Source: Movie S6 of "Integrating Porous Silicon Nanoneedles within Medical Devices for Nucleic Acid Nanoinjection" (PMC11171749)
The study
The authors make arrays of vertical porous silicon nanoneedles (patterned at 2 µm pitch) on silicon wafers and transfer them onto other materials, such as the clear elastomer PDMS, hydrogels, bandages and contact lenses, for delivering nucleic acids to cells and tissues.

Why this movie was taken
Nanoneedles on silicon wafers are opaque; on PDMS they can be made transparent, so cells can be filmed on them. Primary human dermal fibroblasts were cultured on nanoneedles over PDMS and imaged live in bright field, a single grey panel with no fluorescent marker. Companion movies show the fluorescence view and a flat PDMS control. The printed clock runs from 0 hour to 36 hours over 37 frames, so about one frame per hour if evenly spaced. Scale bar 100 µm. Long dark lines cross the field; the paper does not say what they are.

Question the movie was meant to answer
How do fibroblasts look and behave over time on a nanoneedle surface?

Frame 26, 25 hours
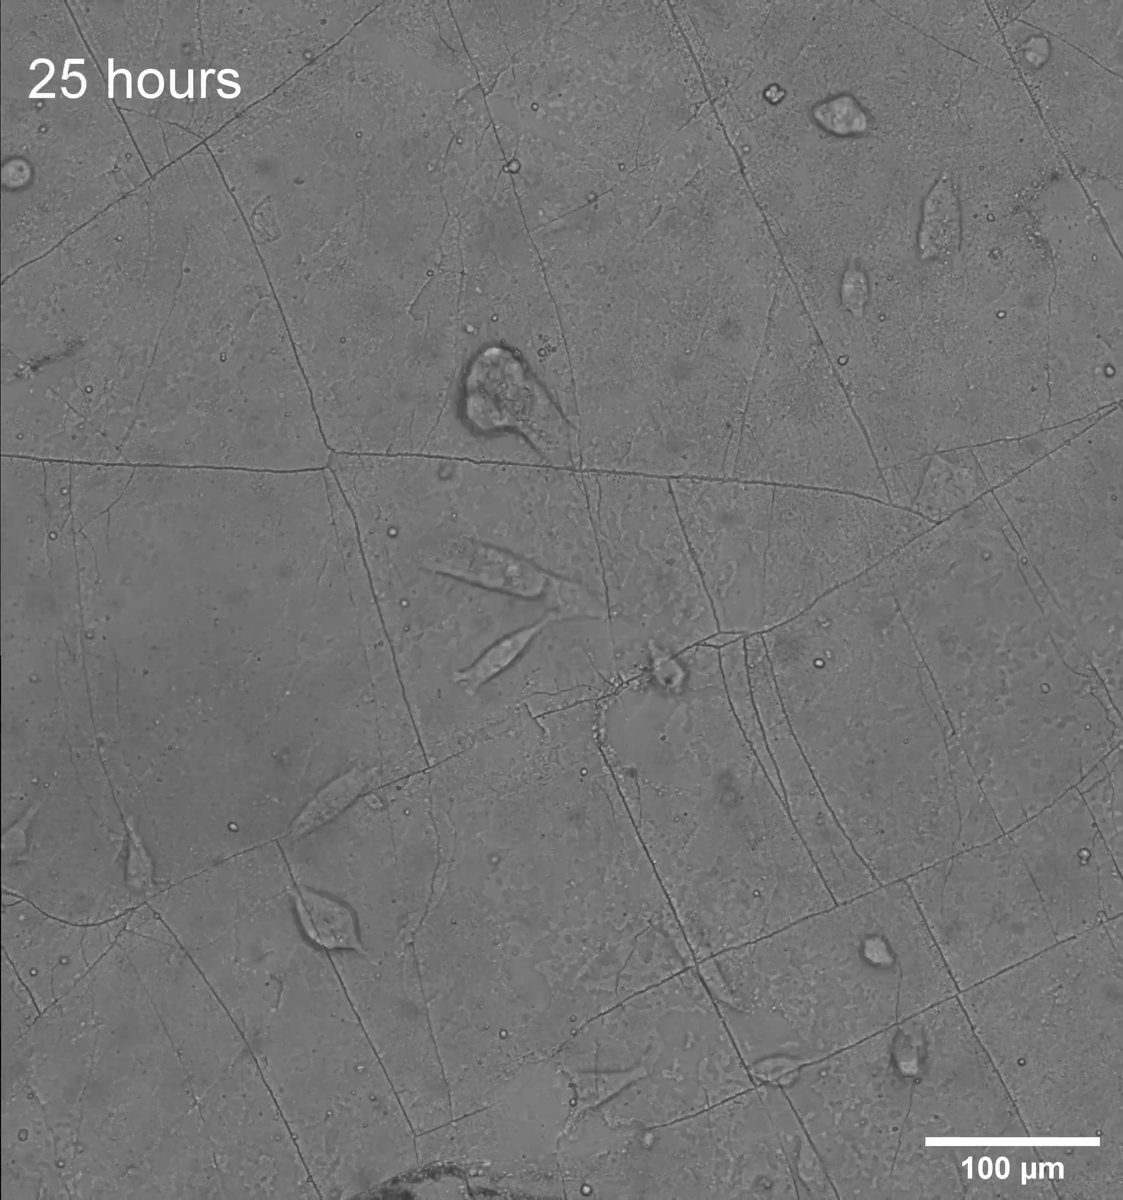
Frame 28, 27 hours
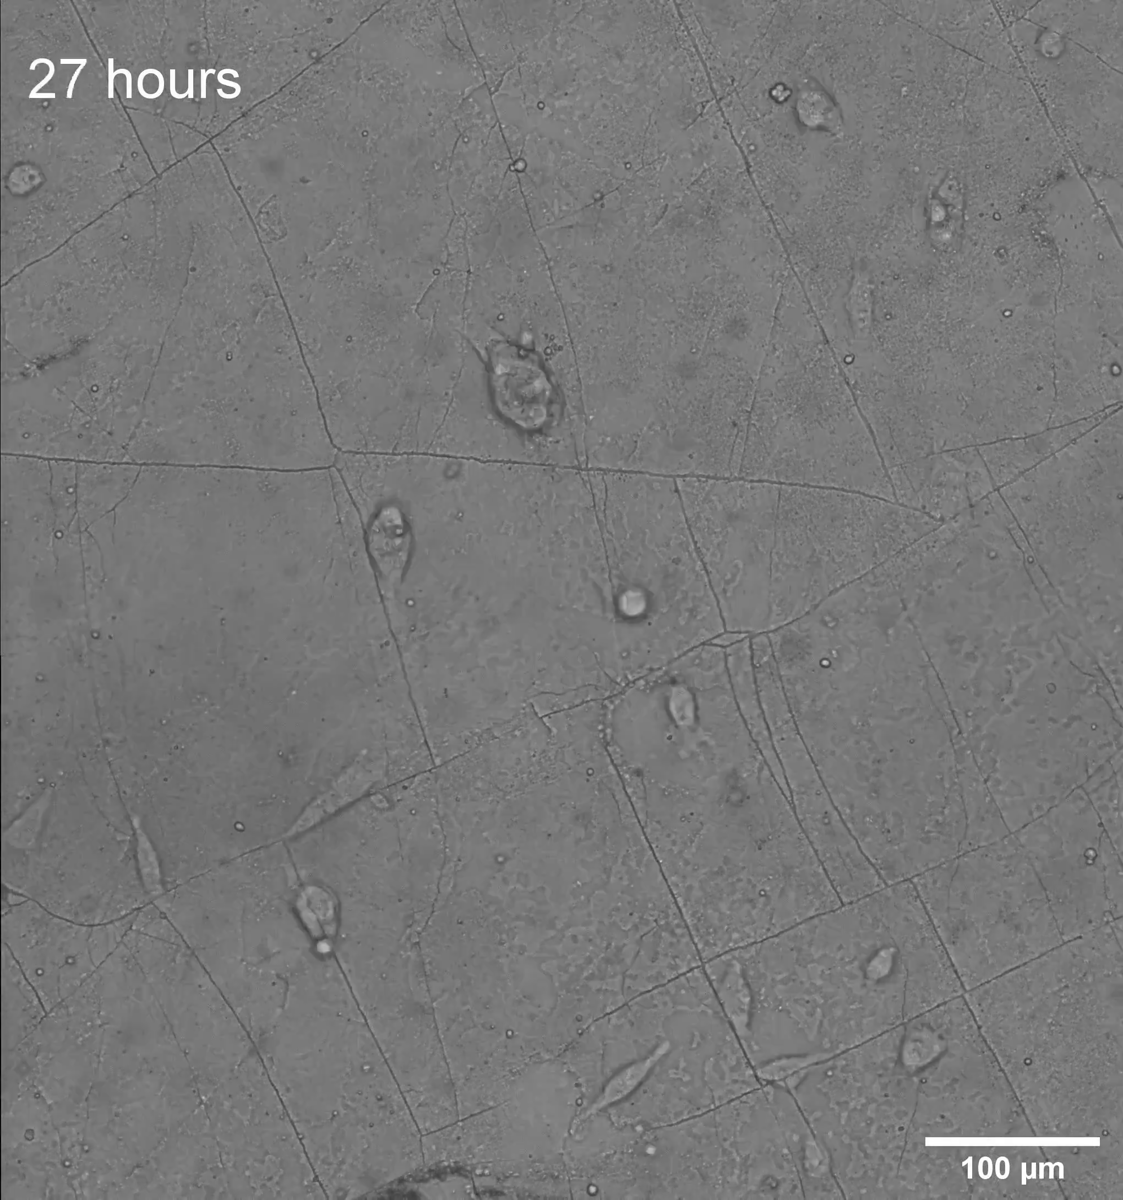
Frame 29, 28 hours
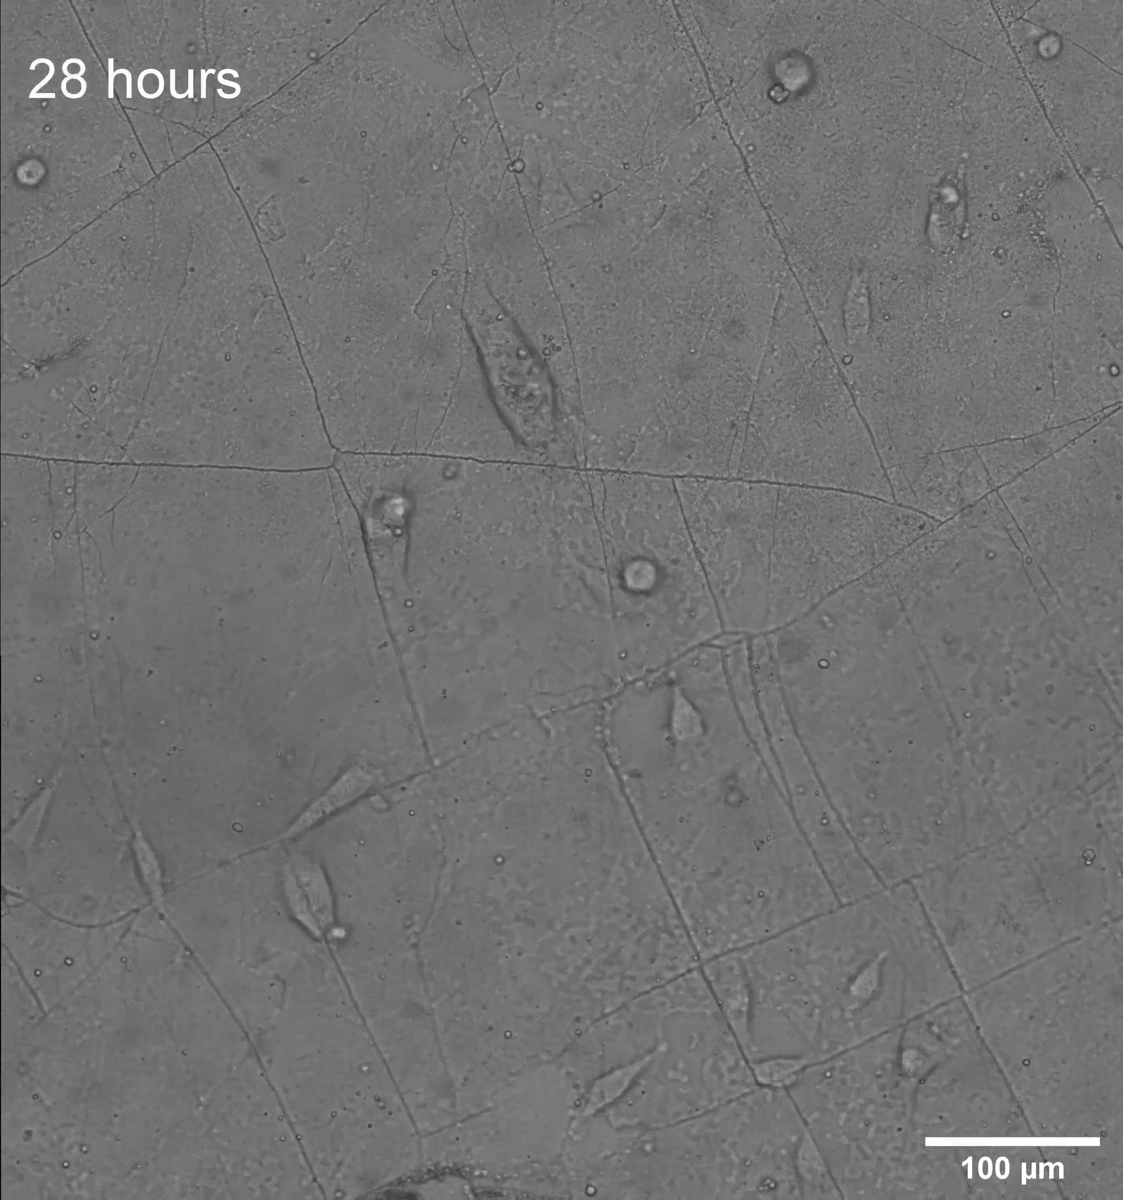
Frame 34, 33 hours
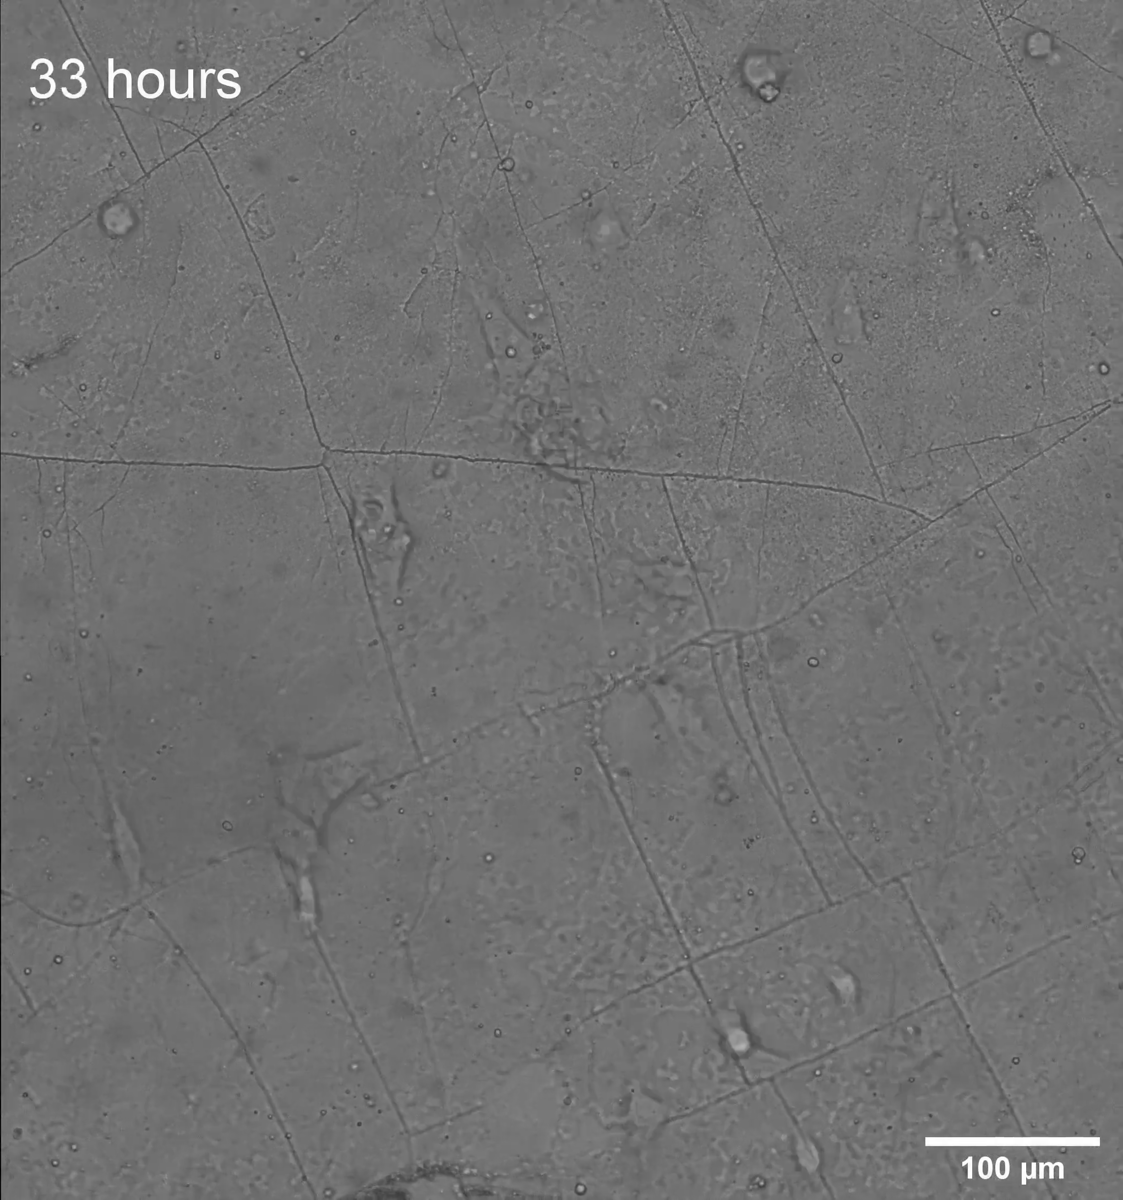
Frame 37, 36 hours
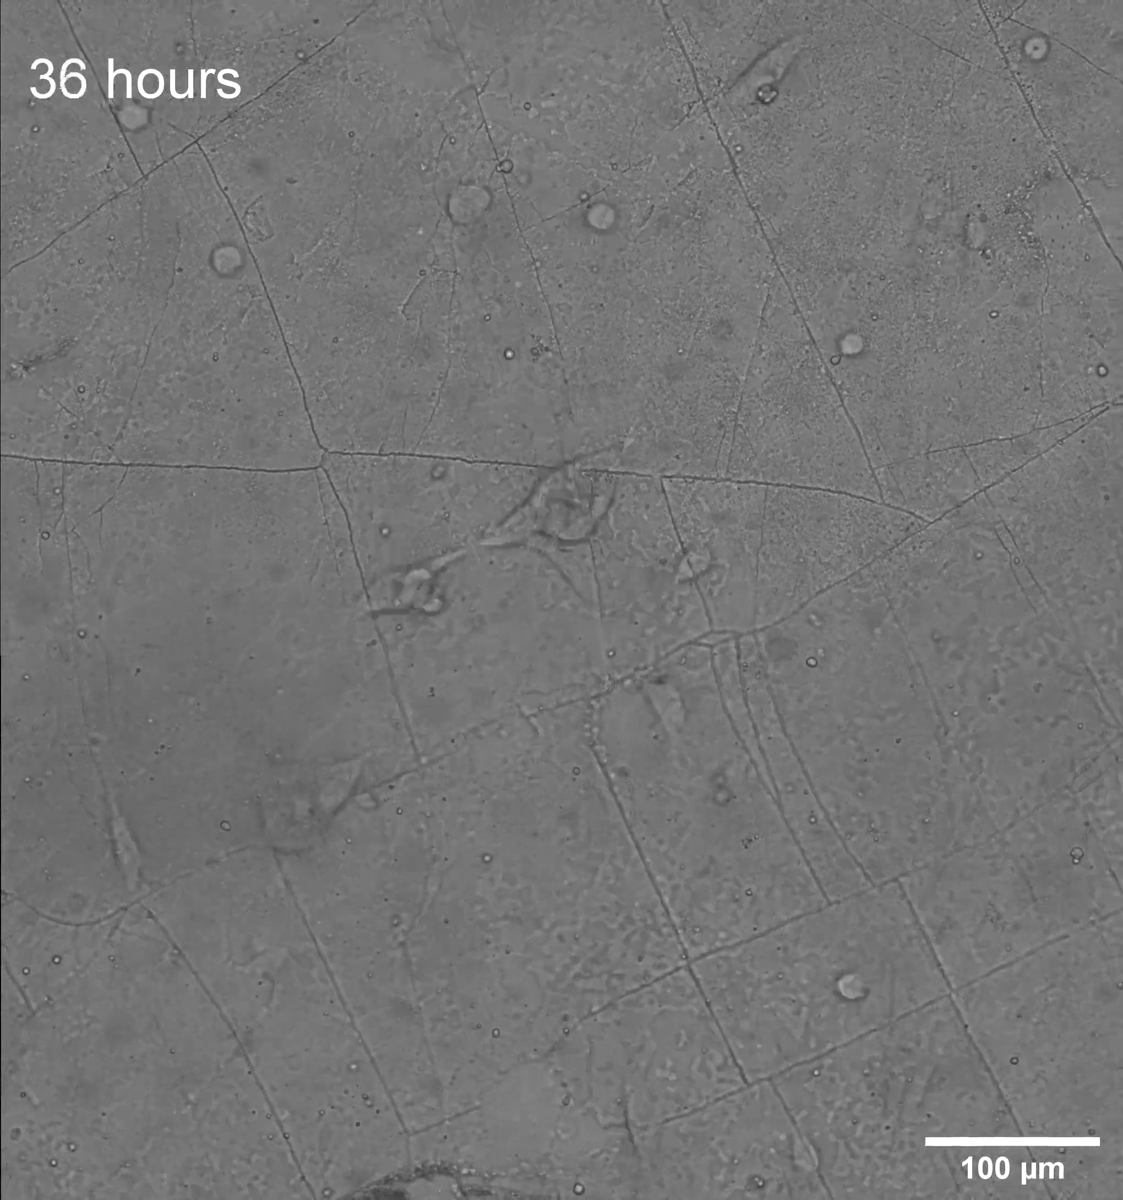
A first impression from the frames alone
Longer-lasting spreading appears late, after about a day of brief grips. Seen: from about 27-28 hours several cells stay flat for hours and the cluster's labelled area roughly doubles in the companion film, according to the notes. Known: porous silicon dissolves in culture medium and fibroblasts deposit matrix. Inference: loss of needle tips, matrix build-up or cell adaptation could shift the balance towards adhesion. The movie resolves neither needles nor matrix, and a field of few cells cannot fix a transition time.

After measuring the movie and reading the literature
Skin cells on dissolving nanoneedles spread late
In one film of skin fibroblasts on dissolving silicon nanoneedles, 9 of 11 followed cells covered more area in the last nine hours than in the first nine, but only 5 of the 11 then stayed flat without a break for five hours or more.

The cause cannot be tested here: no needles or matrix are visible, there is one nanoneedle field, and there are no pre-aged or permanent needles to compare. What can be tested is whether cells spread more, and for longer, late in the film. They do, with limits.

I used the fluorescence film of the same field and followed eleven single cells. Mean area was 409, 414 and 476 um2 in the first three nine-hour windows and 659 in the last; nine of eleven cells were larger late than at the start. Before 27 h a spread cell rounded up in 31 of 92 cell-hours; afterwards in 4 of 57. Of nine cells that were spread in both periods, seven rounded up less often late and two more often. The direction holds at four shape cutoffs, and randomly shifting each cell's record rarely matches it (p=0.002). Added blur or altered brightness does not create the shape change.

Against a neat story: only five of eleven cells held an unbroken spread shape for five hours or more to the end; three rounded up again after 27 h and two were not spread in that window. One of those late roundings I had first discarded as a tracking error; crops show it is most simply real. I also first wrote that cells start spreading at an unchanged rate; counts (30/205 before, 8/40 after) do not support that. There is no common moment: gains begin between 18 and 31 h and a ramp fits better than a step. The cluster's doubling depends on the cutoff and is undone in the last frame.

Cells on flat rubber spread within about 7-11 h and show no late gain, in one field whose clock may not match. I did not measure rounding rates there.

The best guess, about 45%, is dissolution: the authors show only bases at 24 h and nothing at 72 h, and cells were transfected from nanoneedles 12 h before imaging. Matrix deposition, recovery from transfection and small-sample drift remain open. Attachment at 24 h was not clearly lower on needles.

The source paper says cells spread progressively and pictures this cluster spread at 34 h; it pools area without time, and its supplementary figures on segmentation and tracking give no time course. Related work calls needle effects transient. What is new is the count of fewer late roundings, from eleven cells. Fresh cells on pre-aged and non-degrading needles, in replicate fields, would decide.

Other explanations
1. Matrix deposition or remodelling by the cells: about 22%. For: gradual, cell by cell. Against: flat-PDMS cells need no delay; no matrix imaged.
2. Recovery from transfection/seeding stress, or drift in a small sample from one field: about 20%. For: mRNA 12 h before imaging; viability slightly lower on needles, about 84% v 93% (Fig S18b, read off the plot); spread share dips at 9-18 h, then rises. Against: GFP-bearing control cells spread at once, though how they were transfected is not stated.
3. Local differences such as lines, cracks or needle-free patches: about 8%. Some cells lie on the dark lines; not quantified.
4. Unequal start times: needle cells partly spread at 0 h, control all round. Weakens the comparison, not the within-film gain: about 2%.
5. Defocus, brightness or segmentation: about 3%.

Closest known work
Nearest: PMC11171749 (opened), the source: progressive spreading and needle dissolution shown side by side. Left as new: only the within-film measurement that area rises in 9 of 11 cells after about 27 h and that spread cells round up less often.
PMC12038538 (opened): dermal fibroblasts on porous silicon nanoneedles elongate and spread within 24 h; needle effects on phenotype called transient. Same cells and device family; no time-lapse, earlier spreading.
PMC6606440 (opened): hMSCs; needles degraded at 24 h and array-like endocytic pattern gone. Same logic, other readout.
PMC4282547 (opened): L929 on permanent GaP nanowires, low motility and failed division; no delayed spreading in passages read.
PMC4686997 (opened): nanowire density sets motility and shape; no delayed recovery in passages read.
PMC9685449 (opened): corneal cells; retained needles degrade in 72 h.
Hansel et al. on needle mechanotransduction: recalled, not found, untested.

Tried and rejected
Single switch at 27-28 h: rejected. Focus or brightness as cause: rejected. One cell driving the gain: leave-one-out ratios 1.48-1.66 (truncated set). My own truncation of track (832,221): withdrawn, it removed a late rounding that went against the reading. 'Starting rate unchanged': withdrawn. Cluster doubling as a firm number: threshold-dependent and reversed in the last frame. Mean bout length: late bouts are cut by the film's end, so hourly rates used. Track (548,749) is lost at frame 27 and not among the 11. Not run: rounding rate in the control, replicate fields (none), needle imaging, aged or permanent needles.

